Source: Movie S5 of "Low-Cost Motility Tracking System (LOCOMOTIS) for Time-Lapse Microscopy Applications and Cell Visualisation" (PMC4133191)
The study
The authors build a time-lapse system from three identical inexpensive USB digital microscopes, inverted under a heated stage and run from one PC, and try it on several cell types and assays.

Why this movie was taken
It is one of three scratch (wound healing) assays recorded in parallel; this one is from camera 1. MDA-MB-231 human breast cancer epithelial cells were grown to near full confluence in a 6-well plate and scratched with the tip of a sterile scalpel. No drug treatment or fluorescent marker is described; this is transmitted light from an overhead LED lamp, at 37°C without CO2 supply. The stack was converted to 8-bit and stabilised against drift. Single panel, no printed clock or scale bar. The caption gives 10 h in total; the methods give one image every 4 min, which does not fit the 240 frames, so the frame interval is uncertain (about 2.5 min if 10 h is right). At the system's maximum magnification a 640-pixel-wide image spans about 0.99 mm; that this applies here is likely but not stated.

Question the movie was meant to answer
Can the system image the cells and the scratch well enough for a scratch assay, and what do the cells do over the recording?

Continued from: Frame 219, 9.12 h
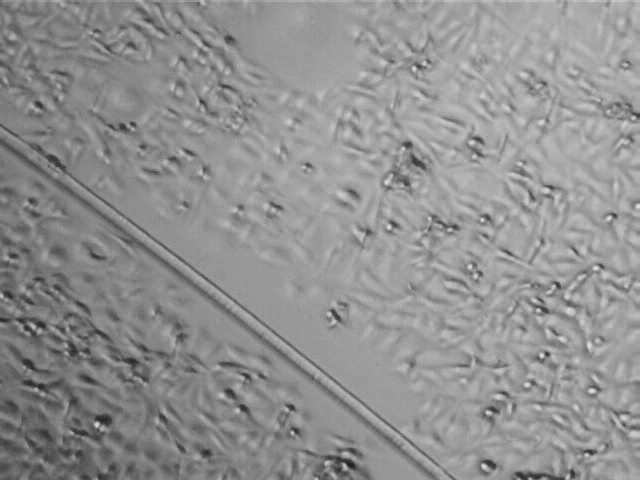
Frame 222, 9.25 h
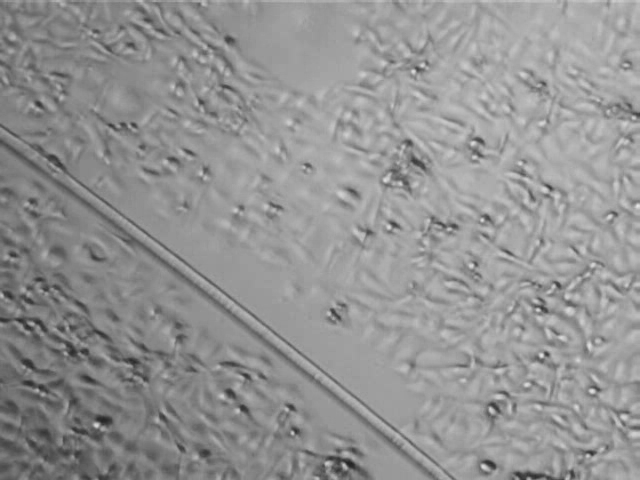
One probable daughter of the recent division, between the large dark clump and the far end of the wound, is beginning to spread. Both lobes are still refractile at 9.16 h, then the lower one dims by 9.21 h and is low-contrast by 9.25 h, while its partner stays rounder and brighter. This strengthens the division reading. Mitotic cortical tension is probably falling as integrin adhesions rebuild, with the two daughters regaining grip at different times, although a lobe collapsing after death would also lose brightness.

Near the far end of the upper margin, a compact dark body broadens against its neighbour and shows a short process below, probably renewed protrusion or contraction against a remaining attachment. Deeper in the layer, one irregular cell draws into a darker, more compact form.

The middle clump remains compact and the body beside the groove stays elongated along it. Spreading in the layer still adds no visible cover to the wound.

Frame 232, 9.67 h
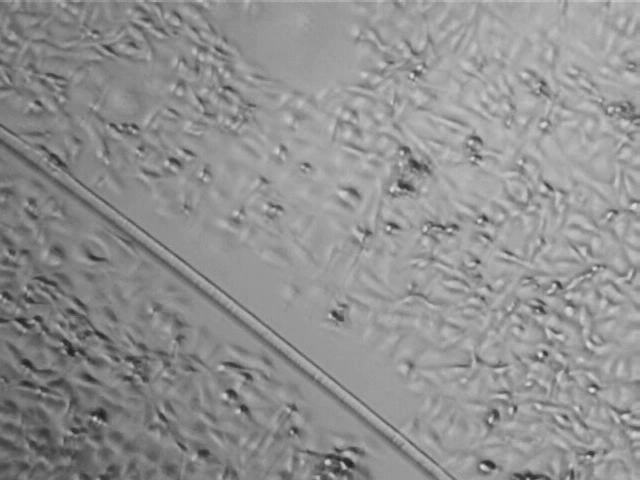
The probable daughters between the large dark clump and the far end of the wound are now both spreading. The rounder, brighter partner dims after about 9.33 h and is nearly flat by 9.46 h. Two lobes flattening in succession strengthen mitotic exit over the collapse of one dying cell; cortical tension has probably fallen as adhesions rebuild.

Elsewhere contraction prevails. The large clump draws its granular centre into two dark masses by about 9.58 h, and the compact row nearby has withdrawn its raised projection by 9.46 h. Deeper in the layer, a needle-thin cell keeps its length until about 9.54 h, then shortens into a small bright body by 9.67 h. Such abrupt shortening fits loss of end adhesions under actomyosin tension, though early mitotic rounding is possible.

Just behind the upper margin, a small compact cell extends thin curved processes, probably through new protrusion and grip. Near the far end, the touching pair separates slightly. The wound remains open, with neither margin clearly advancing.

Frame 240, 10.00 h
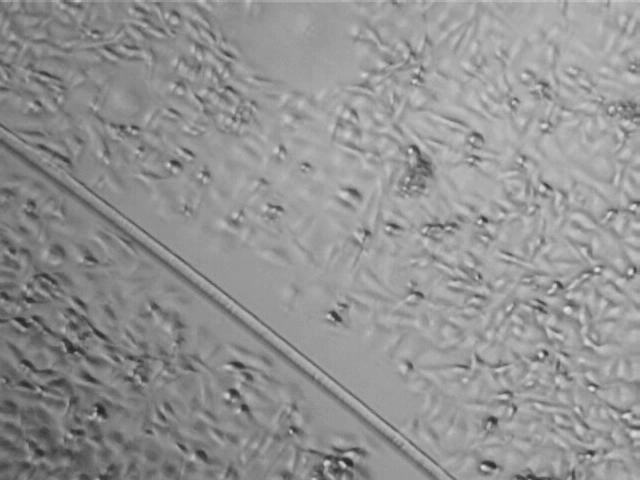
Contraction still outweighs durable spreading as the recording ends. The small cell behind the upper margin withdraws its curved processes and is compact by 9.83 h, so the new grip suggested at 9.67 h did not last. Deeper in the layer, a curved strand shortens abruptly to a small body between about 9.79 and 9.83 h, probably by losing end adhesions under actomyosin tension. Another low-contrast cell becomes compact and refractile by 9.87 h, through loss of grip or early mitotic rounding.

The large clump's contraction also reverses: its two masses join on one side while the lower one breaks into small beads, more like blebbing or fragmentation than healthy spreading. The body on the groove flattens and, after about 9.7 h, lines up end to end with the smaller body behind it as one thin, straight line whose leading end swings off the edge onto flat plastic. Its hold on the groove is therefore not permanent.

The middle clump separates into two unequal bodies at the margin. After 10 h the wound is narrower but open: cells fill nearly all of the space below the groove, while a bare strip remains above it. Little further ground has been gained since about 6.5 h. The groove could block the lower cells, but something else must slow the upper ones; impaired motility without CO2 buffering is one possible contributor.

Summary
MDA-MB-231 cells normally migrate individually, coupling actin protrusion and integrin grip to actomyosin retraction of the rear. At 0 h the scalpel leaves rounded cells lining an open gap. Many on the lower edge re-spread by about 1.05 h, so the blade had loosened them without killing them. Afterwards the layer stays active. Probable divisions appear as rounding, a two-lobed stage and flattening, notably at 1.26–3.31 h, 6.65–7.32 h and 6.8–9.46 h. Other cells shrink, bead or fragment, probably dying.

Conspicuous refractile cells rarely advance: the middle clump on the upper margin holds a process in the gap from about 2.4 h, loses it, spreads at 8.28–8.49 h, then contracts again. Thin, low-contrast cells do the closing. The lower margin moves quickly while re-spreading, then creeps, and reaches the groove over much of its length by about 6.4 h. The upper margin also creeps forward. After about 6.5 h both nearly stall, leaving a bare strip above the groove.

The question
The movie answers the question partly. Imaging is adequate: the gap, groove, spread and rounded cells, and two-lobed stages are recognisable throughout. Flat margin cells have such low contrast that the edge is hard to trace, and nuclei, furrows and lamellipodia are unresolved.

The cells re-spread, reshape, probably divide, sometimes probably die, and partly close the wound. Each margin gains roughly 20–40 µm in 10 h if the maximum magnification applies; the range reflects how faint the edge is. The bare strip below the groove loses most of its area, the wider one above it about a fifth to a half. In the parallel wells, cells also lie close to the groove by about 5 h, before those images blur. Migration and division cannot be separated as sources of the new cover, and with uncertain timing and scale the absolute rate and its limiting cause remain unknown.

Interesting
1. The round body in the gap is still for about 2 h, then drifts some 35 µm onto the groove, touching it by about 4.35 h and flattening along it by 6.44 h. It leaves briefly near 7.87 h, returns, and is swinging off again at 10 h. It is probably a living cell under intermittent contact guidance (moderate confidence); neighbours may have pushed it at first. No cell clearly crosses the groove, so it may also be a barrier. Test by comparing grooved with barrier-insert gaps, using labelled actin and paxillin.

2. Some cells stay round unusually long. One near the large clump is round for over 1.6 h before turning lumpy; another is round for at least 2 h and then divides. This could be delayed anaphase, arrest, death or poor adhesion, perhaps from pH drift without CO2 (low confidence). Test with H2B and caspase reporters, with and without CO2 or HEPES.

3. Both margins slow after about 6.5 h. The groove explains this only for the lower side, since bare plastic still lies ahead of the upper cells (moderate for the stall, low for its cause). Damaged matrix, residue or medium change may limit them; a cell-free patch deep in the upper layer also persists. Test with replicate scratches, nuclear tracking, fibronectin staining and recoating.

